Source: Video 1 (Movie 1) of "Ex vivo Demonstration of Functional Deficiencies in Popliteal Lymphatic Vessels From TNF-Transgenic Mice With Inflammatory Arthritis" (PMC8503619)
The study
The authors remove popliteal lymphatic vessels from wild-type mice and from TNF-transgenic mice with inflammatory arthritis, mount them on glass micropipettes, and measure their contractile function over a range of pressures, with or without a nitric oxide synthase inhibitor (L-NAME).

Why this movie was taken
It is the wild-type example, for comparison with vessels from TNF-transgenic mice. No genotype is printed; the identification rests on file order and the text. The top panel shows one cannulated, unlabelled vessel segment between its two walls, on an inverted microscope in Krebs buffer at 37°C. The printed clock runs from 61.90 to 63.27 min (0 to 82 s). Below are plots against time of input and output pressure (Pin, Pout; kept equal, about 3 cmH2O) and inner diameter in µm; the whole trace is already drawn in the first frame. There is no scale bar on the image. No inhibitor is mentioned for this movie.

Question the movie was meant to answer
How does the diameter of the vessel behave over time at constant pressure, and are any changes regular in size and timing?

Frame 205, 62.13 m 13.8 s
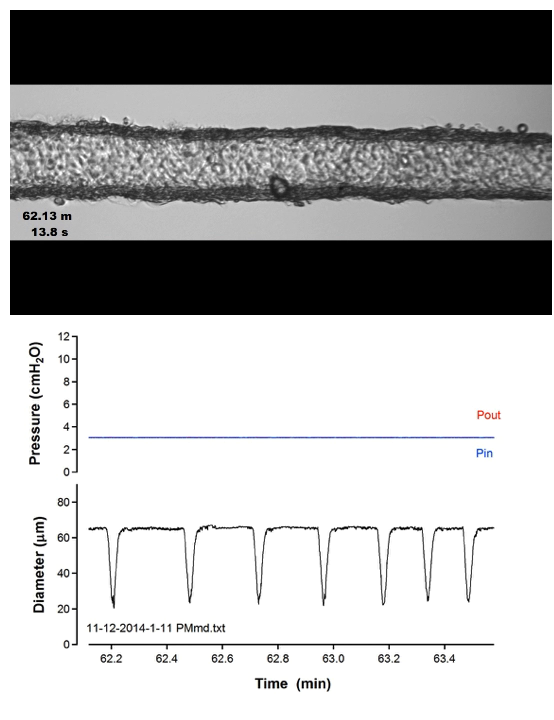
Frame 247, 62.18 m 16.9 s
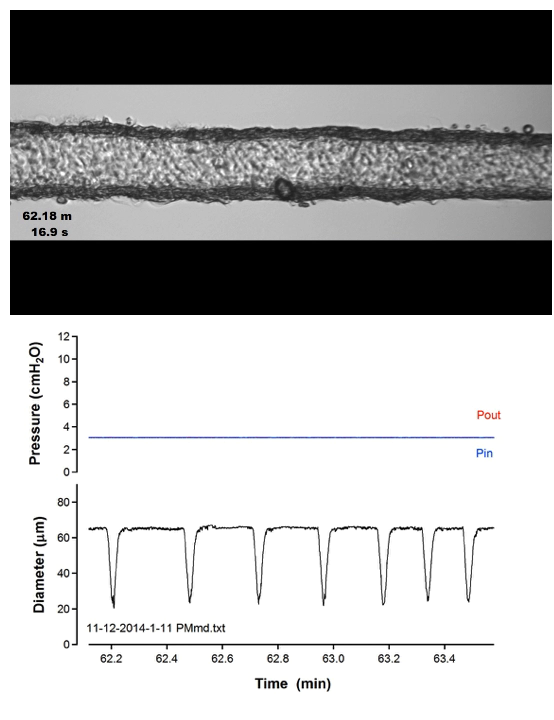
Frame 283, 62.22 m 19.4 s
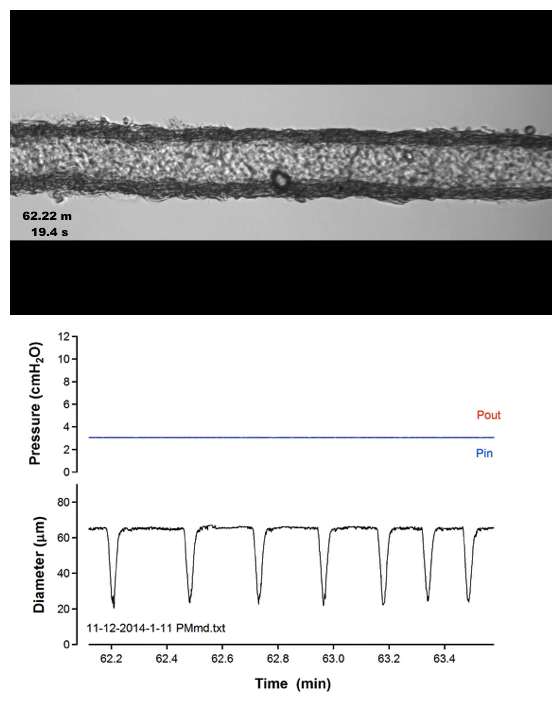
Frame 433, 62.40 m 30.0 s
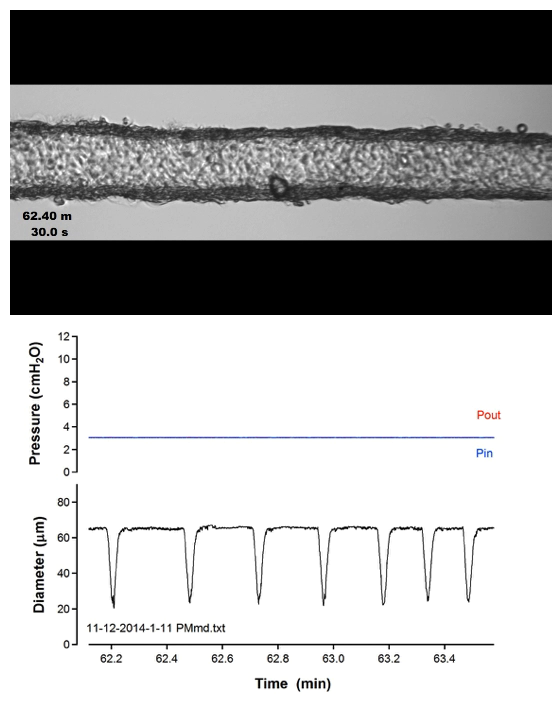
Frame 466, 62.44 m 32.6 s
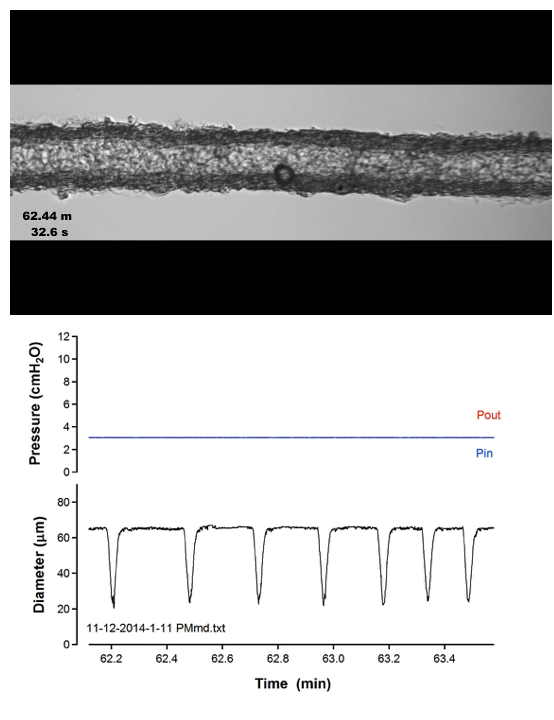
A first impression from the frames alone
A small patch contracts again by itself after the second beat without spreading. Seen: as the rest of the lumen reopens, one wall deepens a dent to about 12 µm near 22 s, then flattens by 24.5 s, while the facing wall keeps its outline. Cells on both sides are drawn toward it, 3-8 µm past their resting place, which suggests active shortening rather than late release. The trace wobbles slightly at the matching time. Inference: local calcium release or an after-depolarisation in a few muscle cells failed to recruit coupled neighbours, through refractoriness, weak local coupling or too little current. It is visible force from a sub-threshold event in muscle usually described as contracting nearly together.

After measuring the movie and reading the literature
Lymph vessel patch squeezes alone between beats
In one mouse lymph vessel, after 2 of the 6 beats whose pause could be followed, a short patch on one side of the wall pulled inward by itself for a few seconds and let go without at once starting a new beat, strongly the first time and about a third as strongly the second.

What cannot be tested comes first: there is no calcium, voltage, drug or cell-identity information in this movie, and only one wild-type vessel. The cause of what follows is untested.

A lymphatic vessel is expected to beat as a unit: excitation crosses its coupled muscle and the whole segment narrows. In this presumed wild-type movie seven such beats occur. In 2 of the 6 pauses that can be followed, something smaller comes after the beat.

After beat 2, one stretch of the upper wall, about 50 px (75 µm by inferred scale) long, stops relaxing and moves inward again, peaking near 22 s. Its inner edge goes from about 3 px back to 10 px on average. Local diameter re-narrows by only 1 px, because the facing wall is pushed outward by 3-5 px: the tube bows as well as dents. The first reader missed the outward shift. The lumen 100 px away relaxes as after other beats.

Is it active? Relative to rest, texture at the left end moves right by 1-2 px and texture on the right moves left by up to 6 px, fading toward the far end. The upper wall between x=46 and 206 shortens progressively by 7.6 px and then lengthens. Slow release, a fold or a moving pipette would not easily do this. The best support is a recurrence: after beat 6 the same patch, nearly relaxed, moves in again, three to four times weaker and about a second later. Against it, diameter barely changes in that second event, so it is seen as displacement and axial shortening only.

The two arthritic-mouse movies show no such patch (0 of 2), although tracking near the Video 2 valve is noisy. One vessel per group says nothing about disease.

The printed trace, shifted by 0.27 min, has a small upward bump at the matching time, not a narrowing. The source paper does not mention the event in the passages read; its Figure 1A carries the same unlabelled bump.

The nearest result opened is PMC12425481: local, non-conducted calcium events in lymphatic muscle between beats. Contractions that fail to spread are known without connexin45 (PMC7600536). What is left as new is the visible one-sided movement in one presumed wild-type vessel; the search covered openly licensed papers only.

I conclude that a local active contraction is likely (about 85%), that muscle is its source is inferred, and that the proposed triggers and reasons for not spreading are untested. Beat 7 starts from the opposite direction, but its origin does not coincide with the patch.

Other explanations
1. Delayed relaxation of a few cells. FOR: event 1 begins before full local relaxation and its diameter re-narrows by only 1 px. AGAINST: progressive axial shortening past rest, and event 2 starting from near rest. About 8%.
2. Passive buckle, fold or slack. FOR: the tube bows. AGAINST: texture is drawn in beyond rest; absent after beats 1, 3, 4, 5 of similar amplitude. About 4%.
3. Pipette movement, bath flow or focus drift. AGAINST: opposite signs on the two sides, decay to about -2 px at the right edge, same place twice. About 3%.
4. A non-muscle or adventitial cell, stump or scar at the patch. FOR: debris and a bead-like cell sit there; same spot twice; axial shortening is not what purely circumferential muscle gives. AGAINST: no side branch visible. Not excluded, roughly one in four within the active reading.
5. The patch paced beat 7. FOR: beat 7 starts with a leftward shift where beats 2, 5 and 6 start rightward. AGAINST: convergence at frame 1102 is near x=30-60, not the patch, and beat 7 came about 3.3 s after event 2 peaked. Came out against.

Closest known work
Nearest, opened: PMC12425481 (passages): mouse collecting lymphatics; stochastic, localised, non-conducted calcium transients in lymphatic muscle in diastole, variable between cells. Same: local, between beats, unspread. Differs: calcium with contraction suppressed by wortmannin or nifedipine; no visible wall movement in the passages read.
Opened: PMC7600536 (passages): popliteal vessels lacking smooth-muscle Cx45 show contractions that fail to entrain the segment; controls contract the whole segment. Differs: knockout, lengthwise bands rather than a one-sided patch.
Opened: PMC10492848 (passages): double contractions under ERG block, extremely rare in normal rat vessels; on the diameter trace, not a patch.
Opened: PMC12148206 (passages): local contraction only in modelling.
Other hits were seen only as titles and abstract openings.
Left as new: the visible one-sided wall movement without a beat in one presumed wild-type vessel.

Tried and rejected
- First upper-wall edge map failed because the black border was taken as wall; one script crashed; the first trace digitisation was contaminated by the file-name text. All redone.
- Texture tracking is unreliable in systole (jumps of 7-14 px); only diastolic values used. Lower-wall tracks at x below about 75 fall on the printed clock and were not used.
- Second tracker: 12.4 px after beat 2 is a mismatch and not quoted; Video 2 output noisy near the valve.
- Beat 7 starting at the dent: not supported.
- Repeated frames (117 near-identical neighbours) coarsen timing to about 0.2 s.
- Earlier draft figures corrected: event 2 is 3-4 times weaker, not at least four; control axial length is within 0.9 px, not 0.6.

